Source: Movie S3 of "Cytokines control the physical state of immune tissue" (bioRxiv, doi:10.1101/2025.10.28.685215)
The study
The authors culture primary human B lymphocytes, isolated from donor blood, in suspension. They stimulate them with multimerized CD40L, which mimics a signal from T follicular helper cells, and test two further helper-cell cytokines, IL-4 and IL-21. They compare the cultures with agent-based simulations.

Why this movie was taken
It compares stimulation conditions side by side. It appears to be brightfield time-lapse, with no fluorescent marker; grey level shows only how cells and material block or scatter light. There are eight panels in four columns, labelled in the top row, left to right: CD40L; CD40L + IL4; CD40L + IL21; CD40L + IL4 + IL21. The two rows are not labelled; they may be two donors (the paper used two) or another difference such as cell density, which is unsure. The printed clock runs from 0 min to 64 h 50 min, about 10 min per distinct frame; many frames are duplicates. Scale bar 200 µm in each panel.

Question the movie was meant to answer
How are the B cells arranged over time in each condition, and does the arrangement differ between the cytokine conditions or between the rows?

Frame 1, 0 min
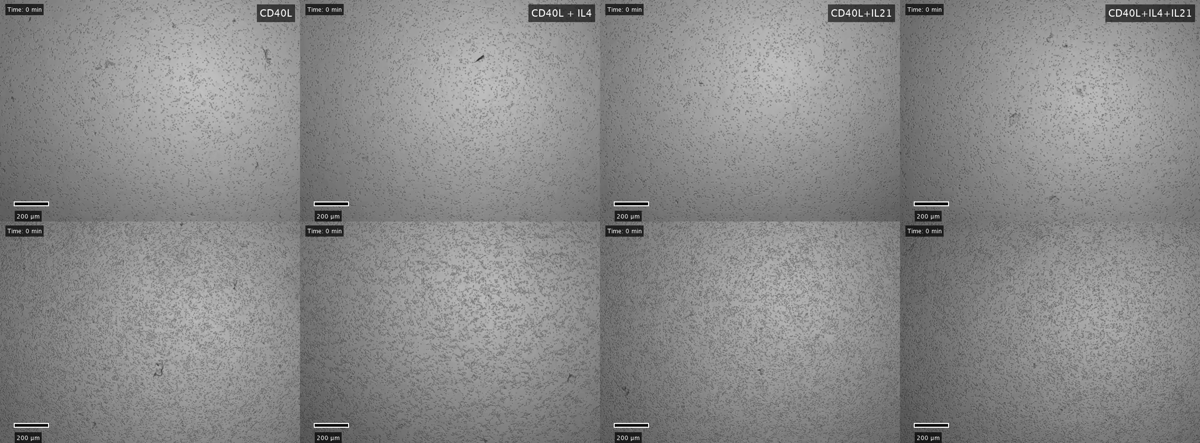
Resting human B cells lie dispersed on the floor of these wells, some perhaps still sinking out of suspension, and their response to T-cell help has yet to show. In a lymph node, a follicular helper T cell presents CD40L, which clusters CD40 on the B cell and, through TRAF adaptors and NF-κB, drives survival, growth and entry into division. Multimerized CD40L replaces that contact here. IL-4, acting mainly through STAT6, supports survival and proliferation; IL-21, mainly through STAT3, promotes division and plasma-cell differentiation, but can favour death in some contexts. In EBV-transformed B cells, whose LMP1 protein mimics an always-active CD40, LFA-1–ICAM-1 adhesion holds cells in clumps (PMC5705804), so CD40-stimulated cells that meet may also stick. The experiment asks whether these inputs change how the cells gather over time.

At 0 min the cells lie mostly as singles, with short chains and small groups where they are crowded, and no large, compact clusters in any condition. Those contacts probably reflect chance settling rather than adhesion. The lower-row cultures are clearly denser, so their cells should meet more often whatever the cytokine; whether this reflects donor or seeding is unknown. The lower CD40L + IL4 culture looks slightly more patchy, a starting difference to remember. Without a marker, activation state cannot be read directly.

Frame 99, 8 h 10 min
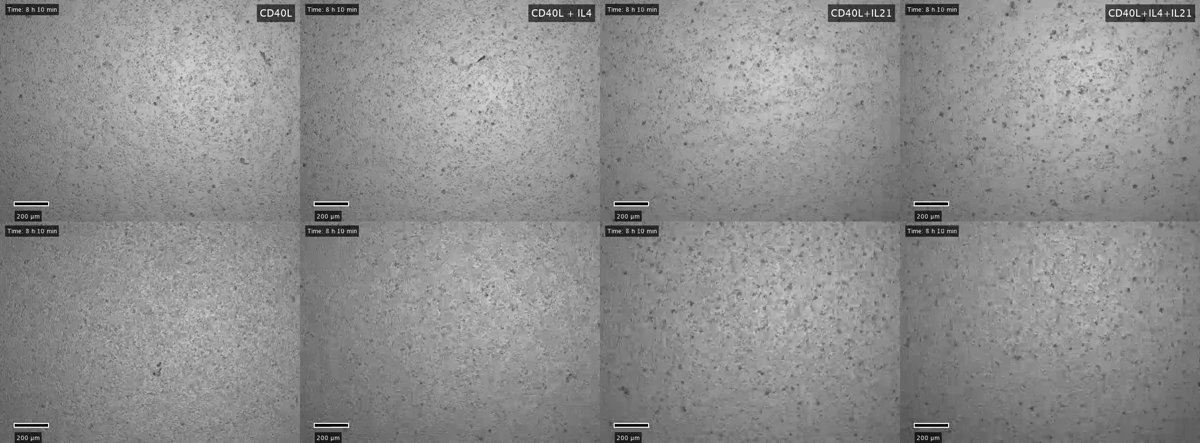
The B cells have begun to gather into compact aggregates, most clearly where IL-21 accompanies CD40L, but which IL-21 mixture leads depends on the row. In the upper cultures, small clumps emerge at about 3–4 h with both cytokines, which by 8 h have roughly 80 clumps in the field, against about 50 with CD40L + IL21 and 35 with CD40L alone or with IL-4. In the lower row, CD40L + IL21 leads with about 80, then both cytokines with about 45 in a blurred field. The clumps enlarge and darken as more cells overlap, reaching roughly 20–40 µm. Activated human B cells usually need more than a day to divide first, so these are probably existing cells meeting and sticking, plausibly through LFA-1–ICAM-1 adhesion; IL-21 may add to adhesion or motility, but neither is measured here.

Lower CD40L and CD40L + IL4 have only about a dozen clumps each and remain grainy despite their density, so crowding alone does not explain clustering. The early patchiness in lower CD40L + IL4 faded without producing large aggregates; an unstimulated culture in a companion movie (Movie S1) starts and loses similar patchiness, supporting chance settling. More cells also come into view during the first hour, so settling was probably still finishing. Fine focus and compression limit counting of single cells.

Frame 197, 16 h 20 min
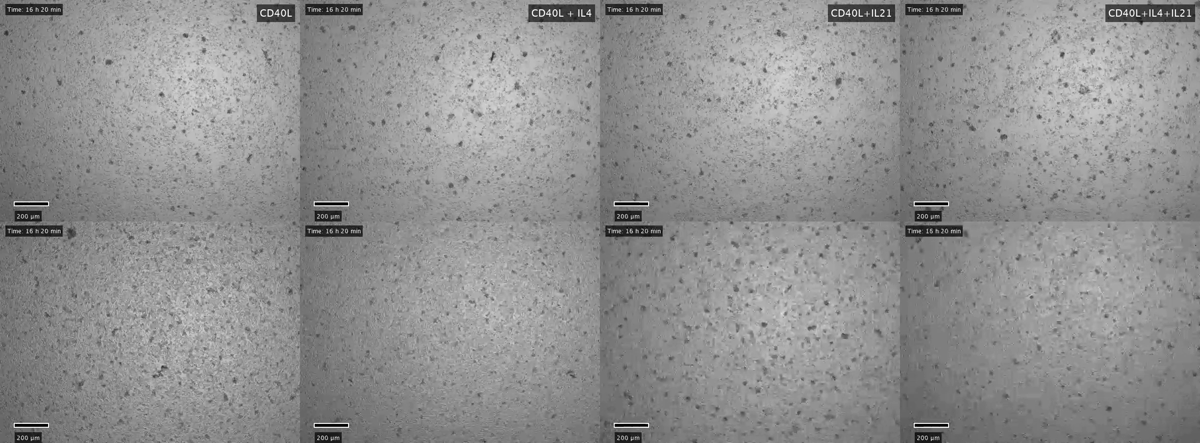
CD40L alone now proves sufficient to make B cells aggregate; the cytokines mainly change how soon and how far this goes. In the upper row, CD40L and CD40L + IL4 have added clumps steadily, roughly doubling since 8 h to about 65 and 80 in the field, so they approach or match CD40L + IL21 (about 80); both cytokines still lead with about 110. The lower CD40L culture stays grainy until roughly 10–12 h, then rises from about 30 to 80 small, irregular clumps. The lag fits adhesion molecules having to be made or activated downstream of CD40, but that is a guess. In a companion movie of the study (Movie S1), cells given no stimulus, IL-4 alone or IL-21 alone form almost no clumps by this time, so CD40L is also needed.

Where IL-21 was present, aggregates become darker and more discrete, and the upper cultures keep many single cells between them. This suggests continued capture and compaction, still probably before most first divisions. Lower CD40L + IL21 has the most clumps; adding IL-4 there gives fewer, and lower CD40L + IL4 remains the least clustered with about 35, as it was when in good focus at 14 h. IL-4's effect therefore differs between rows, since it does not hold back the upper cultures.

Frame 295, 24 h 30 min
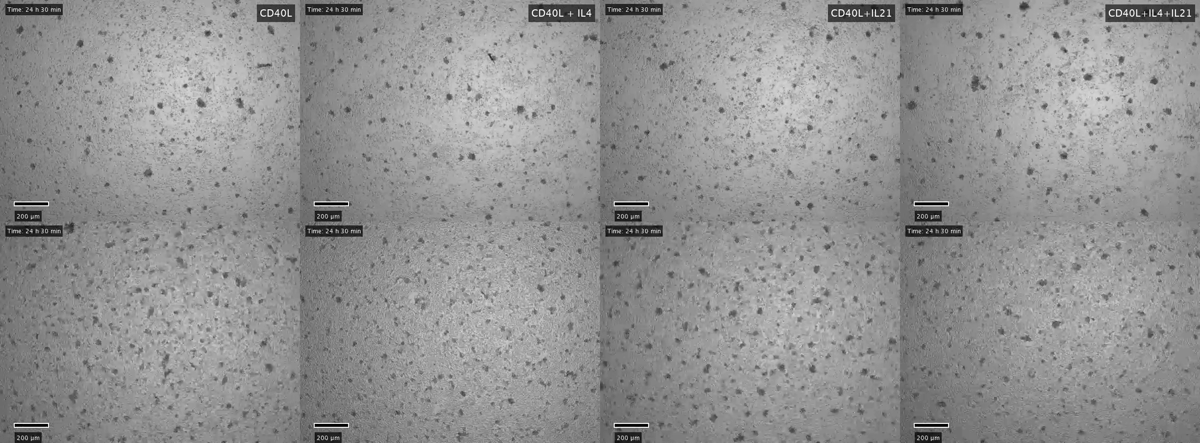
The B cells are beginning to move from forming many small clumps to building fewer, larger ones, but the cultures are at different stages. The shift is clear only in the upper culture with both cytokines, where clump number has fallen by about a fifth since 16 h, several aggregates reach about 50-70 µm and some are lobed. That pattern suggests whole clumps meet and fuse while still capturing single cells, although individual fusions cannot be followed here. Upper CD40L + IL4 and CD40L + IL21 are roughly level, and upper CD40L is still gaining clumps. Aggregates darken in all four. Activated B cells also enlarge around this time, which may add bulk; division alone would not readily reduce clump number.

The lower cultures lag: their clumps stay smaller and more numerous among abundant single cells, and number is still rising. Lower CD40L has about doubled its clumps since 16 h and now has at least as many as CD40L + IL21, so the lead there is closing. Lower CD40L + IL4 roughly triples, to over 100, mostly after 18 h, so IL-4 delays aggregation in this row rather than preventing it. Focus sharpens in that culture around 20–22 h and makes the rise look steeper.

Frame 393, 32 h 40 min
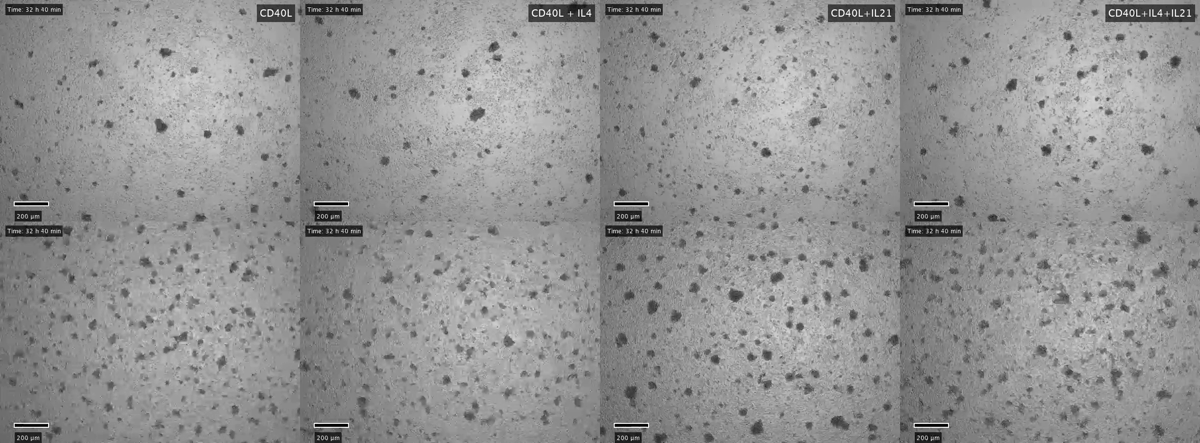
The B-cell aggregates are now merging with one another, so growth no longer depends only on picking up single cells. In upper CD40L + IL4, two neighbouring clumps close their gap and join at about 29 h; the product stays bent and lobed through about 31 h and tightens into a compact mass of roughly 80 µm only by about 32 h. In upper CD40L, two clumps join at 30 h, become an oval by 31 h, take in a third at about 31 h 40 min and are compact again by 32 h 20 min. Rounding within about one to three hours suggests that cells rearrange to increase mutual contact, as expected of mobile, adhesive cells. Whether clumps meet by crawling or by drift in the medium is unclear.

Upper CD40L + IL4 + IL21 retains many large aggregates, but upper CD40L + IL21 still has numerous small ones, so its small early start has not become a size advantage there. The lower cultures are coarsening too: CD40L + IL21 has the darkest, most discrete clumps, and both cytokines together now give large lobed ones, although focus fluctuates. First divisions may be beginning to contribute, but none can be resolved.

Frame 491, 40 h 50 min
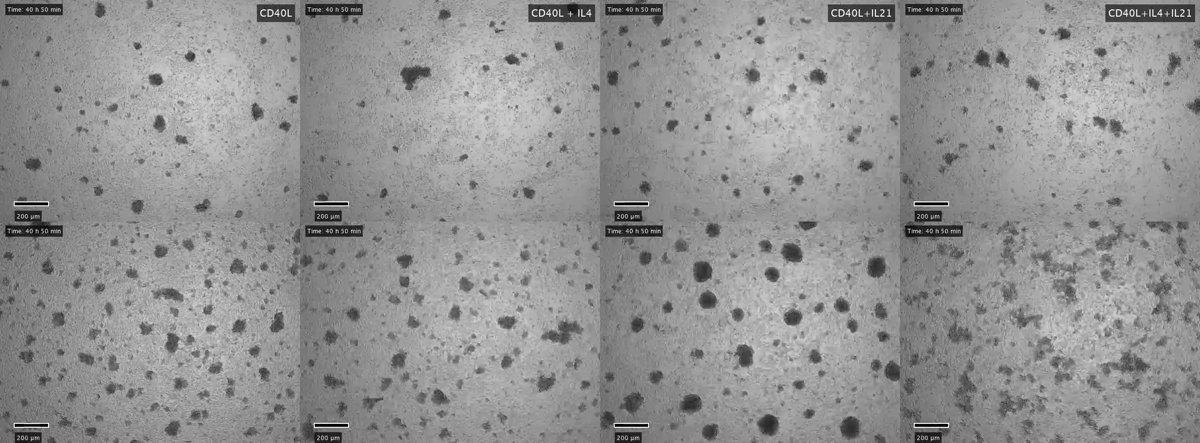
The lower B-cell cultures have now split into two kinds of aggregate. With CD40L + IL21, clumps merge and compact into fewer, dark, nearly round bodies, the largest about 120 µm across, separated by clearer spaces. With IL-4 added, clumps join into pale, irregular, branched masses that persist and extend from about 35-36 h instead of rounding up. Both populations stick on contact, but only the first appears to rearrange fully afterwards. IL-4 may alter cohesion, motility or attachment to the well floor; this is a guess, and poorer focus may exaggerate the paleness.

The difference is not general: the upper culture with both cytokines keeps discrete clumps, so density or donor probably matters. In upper CD40L + IL4, several clumps converge from about 36 h and join between 39 and 40 h 40 min into a lobed, branched mass of roughly 160 µm, supporting growth by merger. Upper CD40L + IL21 has also coarsened, reducing its earlier lag. Division may add bulk but is not resolved.

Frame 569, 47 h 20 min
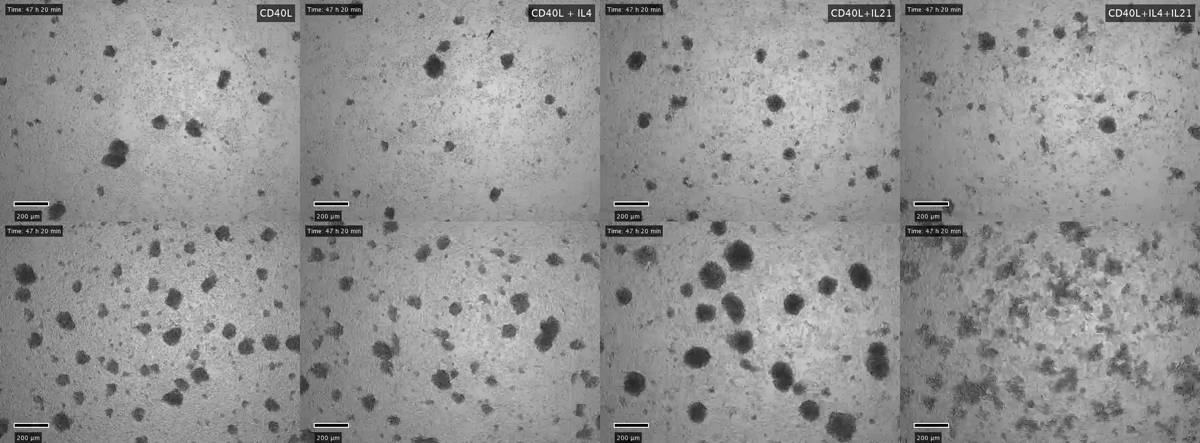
The B cells still coarsen by whole-clump merger, and most merged clumps then tighten. With CD40L + IL21 in the lower row, one lobed aggregate smooths to an oval by about 43 h and is nearly round, roughly 170 µm across, by 45-47 h. It also shifts some 300 µm while its neighbour barely moves, so uniform drift cannot explain how these two converge; collective crawling or local currents could. In upper CD40L, two clumps have just joined and keep their two lobes.

The lobed mass in upper CD40L + IL4 turns as a unit, through roughly 120° between 42 h 40 min and 43 h 30 min while keeping its length of about 190 µm, and then tightens to about 130 µm. A body that turns without bending is internally cohesive and weakly anchored.

The lower culture with both cytokines remains the exception: its pale branched masses have not rounded after more than ten hours, so slow compaction alone is less likely. The upper counterpart fuses two adjacent clumps into one compact body, and lower CD40L + IL4 also forms compact clumps. Neither IL-4 nor the combination therefore always blocks rounding; density, donor or floor attachment probably contributes.

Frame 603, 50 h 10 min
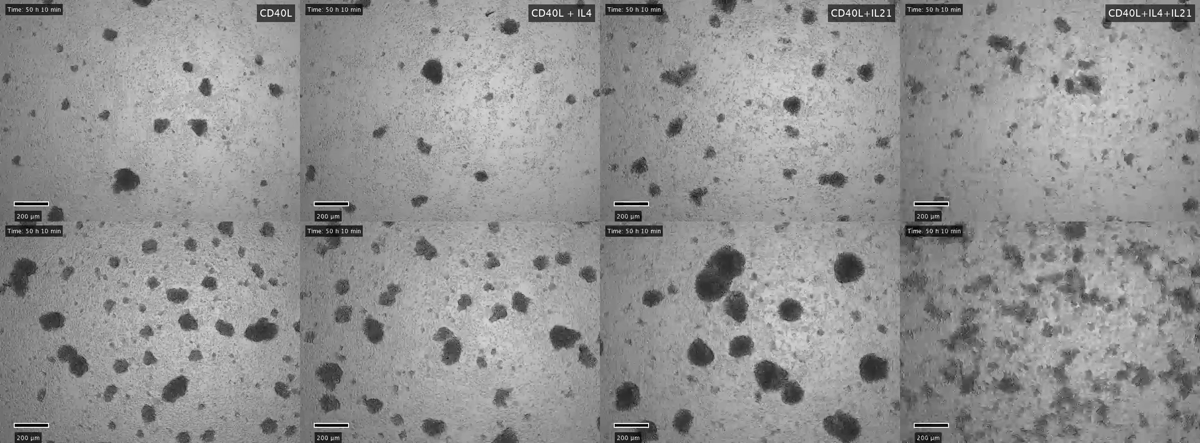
The B-cell aggregates are now fusing in rapid succession, and the products become the next partners. With CD40L + IL21 in the lower row, two neighbours touch by 47 h 50 min, form one elongated body by 48 h 20 min and are nearly round, about 170 µm, by 50 h. Nearby, smaller clumps join a larger one and smooth to an oval by 49 h 20 min; this then meets another merged mass, leaving a fresh two-lobed aggregate over 300 µm long. Division is too slow to explain such steps. Cells rearranging to gain mutual contact, much as a liquid drop rounds, fits better.

The behaviour does not require IL-21: upper CD40L's two-lobed clump rounds within about an hour, a row of lower CD40L clumps fuses into an oval, and lower CD40L + IL4 tightens too. The lower culture with both cytokines stays branched. Its upper counterpart now also forms a loose, irregular mass after clumps meet, but this is too recent to call a failure to compact.

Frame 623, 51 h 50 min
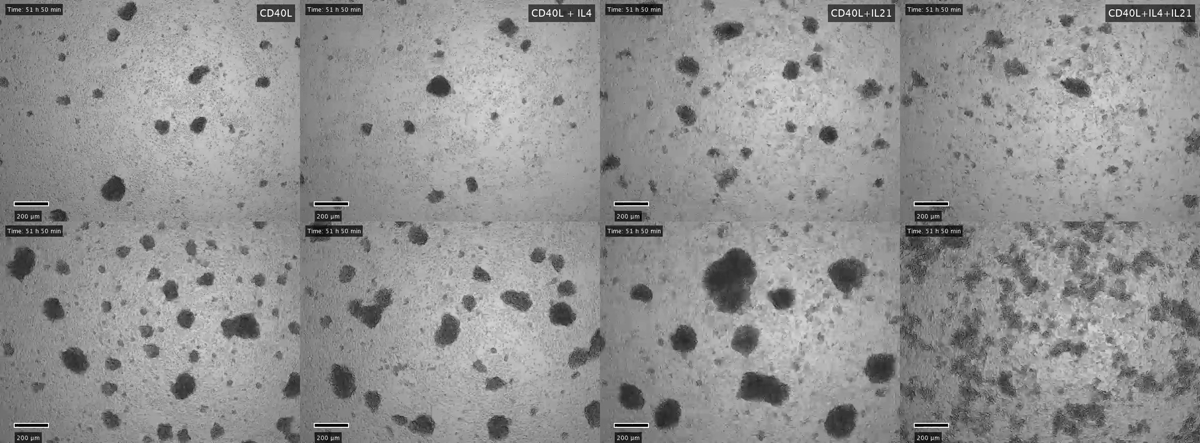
The B cells in lower CD40L + IL21 keep fusing, but rounding now seems to slow with size. The two-lobed aggregate takes in a third neighbour, which touches it by about 50 h 40 min and is absorbed by 51 h 20 min, leaving a body of roughly 340 by 290 µm that is still lobed. The nearby pair joins into an elongated mass of about 280 µm that remains blocky after more than an hour, whereas two smaller clumps meet around 51 h and are nearly round by 51 h 50 min. A cohesive, liquid-like tissue should behave this way, because cells in larger aggregates must rearrange over longer distances; in fusing spheroids of other human cells, the fusion time grew with radius (PMC7387529).

With both cytokines, the loose mass in the upper culture tightens into a dense, elongated clump, so its irregularity was transient. Its lower counterpart stays branched through repeated focus shifts, strengthening the view that the cytokine pair alone does not prevent compaction. Upper CD40L and lower CD40L + IL4 also join neighbouring clumps, so fusion remains common to the conditions.

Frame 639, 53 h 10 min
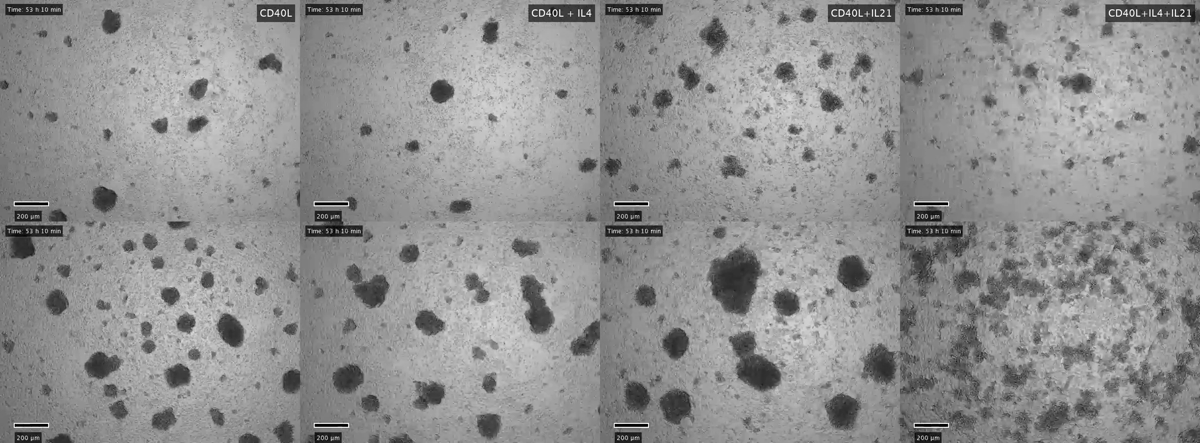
The B cells keep building larger aggregates by pairing whole clumps, and CD40L + IL4 now does this clearly in both rows. In the lower culture, a small clump touches a large round one by about 52 h 30 min, an elongated neighbour joins within 10-20 min, and the three form a chain roughly 350 µm long, still lobed. In the upper culture, two small clumps close their gap steadily over about 50 min and become one short oval by 53 h 10 min, while the large clump nearby barely moves. Such local approach argues against uniform drift; crawling or pulling through intervening cells is possible.

Merged bodies also tighten: lower CD40L's blocky aggregate becomes a smooth oval. Lower CD40L + IL21's blocky mass is oval by about 52 h 30 min, some two hours after its parts touched, against under an hour for the smaller pair there; slowing with size therefore remains plausible, and the largest body is still irregular. The new oval already touches another clump. The lower culture with both cytokines stays branched.

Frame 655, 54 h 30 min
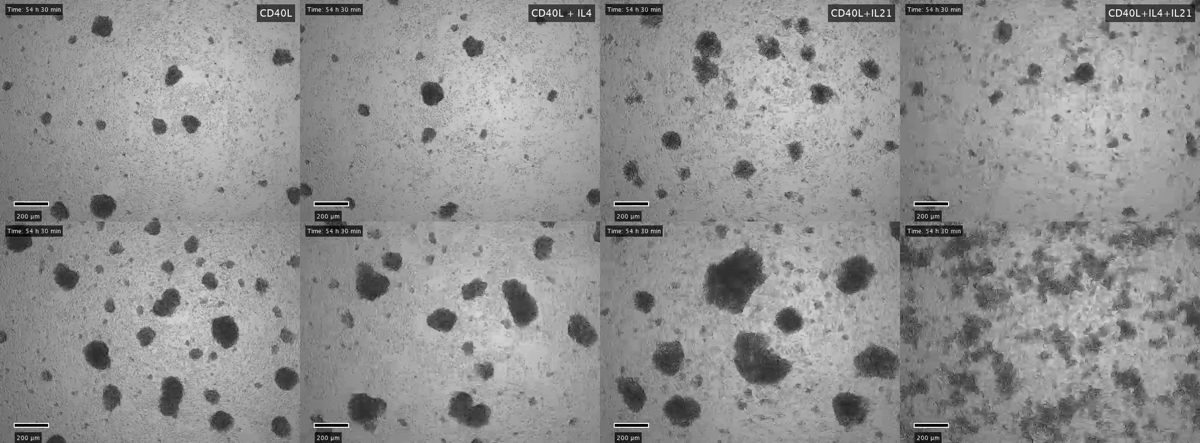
The B-cell aggregates are now working through the contacts they just made, and joints between clumps fill in within about an hour. In lower CD40L + IL4, the three-clump chain loses its waists by 54 h 20 min and shortens to a stout body of roughly 280 µm, while two smaller neighbours merge. With CD40L + IL21, the touching oval and its partner share a broad junction by 53 h 40 min, yet their roughly 300 µm product stays notched and the largest body irregular, so slower rounding at large size remains possible.

Lower CD40L pairs clumps at two sites, and two newly touch in upper CD40L + IL21. In upper CD40L + IL4, smaller clumps move closer to the central one from opposite sides. Uniform drift cannot do that; a converging current, crawling or pulling through intervening cells could.

With both cytokines, the upper elongated clump rounds up while the lower masses stay branched; their apparent coarsening is uncertain because focus shifts.

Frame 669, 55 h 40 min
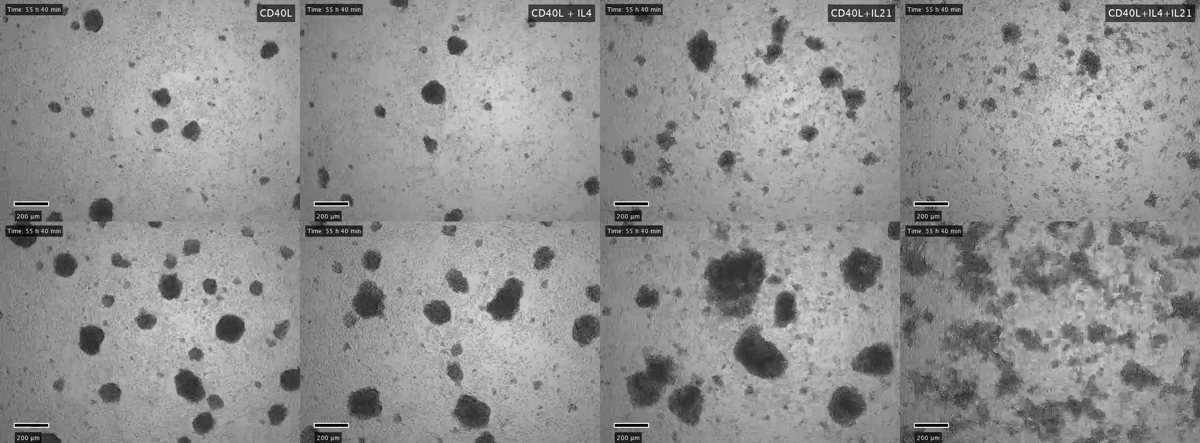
The B-cell clumps joined earlier are tightening, and another aggregate now turns as a single body. In lower CD40L + IL4, the stout mass swings from one diagonal through upright to the opposite one, roughly 60° in about 70 minutes and mostly after 55 h, while a small clump reaches its edge and remains as a bump. Turning while keeping its length of about 280 µm suggests strong internal cohesion and weak anchorage to the floor; collective crawling or a local current could supply the torque.

In lower CD40L + IL21, two neighbours join by about 55 h 30 min and the notched body smooths, while the largest stays irregular. Upper CD40L + IL21's touching pair is one body by 55 h, and both lower CD40L pairs consolidate.

Upper CD40L's three clumps draw nearer. In upper CD40L + IL4, two clumps still approach the centre but another backs away, weakening a steady converging current. Lower CD40L + IL4 + IL21 remains branched, with changes in texture confounded by focus.

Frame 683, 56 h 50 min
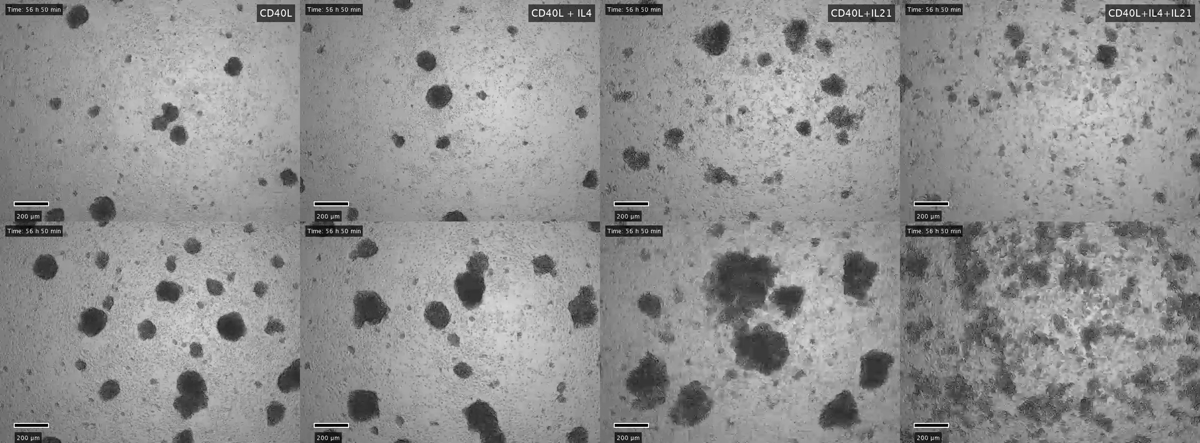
The B cells in lower CD40L + IL4 now show rotation leading into fusion. The stout mass keeps turning the same way, through roughly another 150° in 70 minutes, supporting strong cohesion and weak floor attachment. It meets a smaller neighbour by about 56 h 20 min, which stays attached as a paler lobe. The main body also shortens to roughly 230 µm and darkens, so its cells are probably packing more tightly, although tilting out of the plane could contribute. Another small clump joins a larger one nearby.

Upper CD40L's three clumps have converged into a lobed trio, and a lower CD40L pair forms a two-lobed body. With CD40L + IL21, neighbours join in the upper culture, while below, the bean-shaped aggregate finally rounds by about 56 h 20 min, some three hours after its parts touched, and an elongated clump becomes compact. Slower rounding in larger bodies therefore still fits, and the largest body remains irregular, with a paler, more ragged edge on the side facing its neighbour.

Upper CD40L + IL4 clumps draw closer without all touching. The lower culture with both cytokines remains branched.

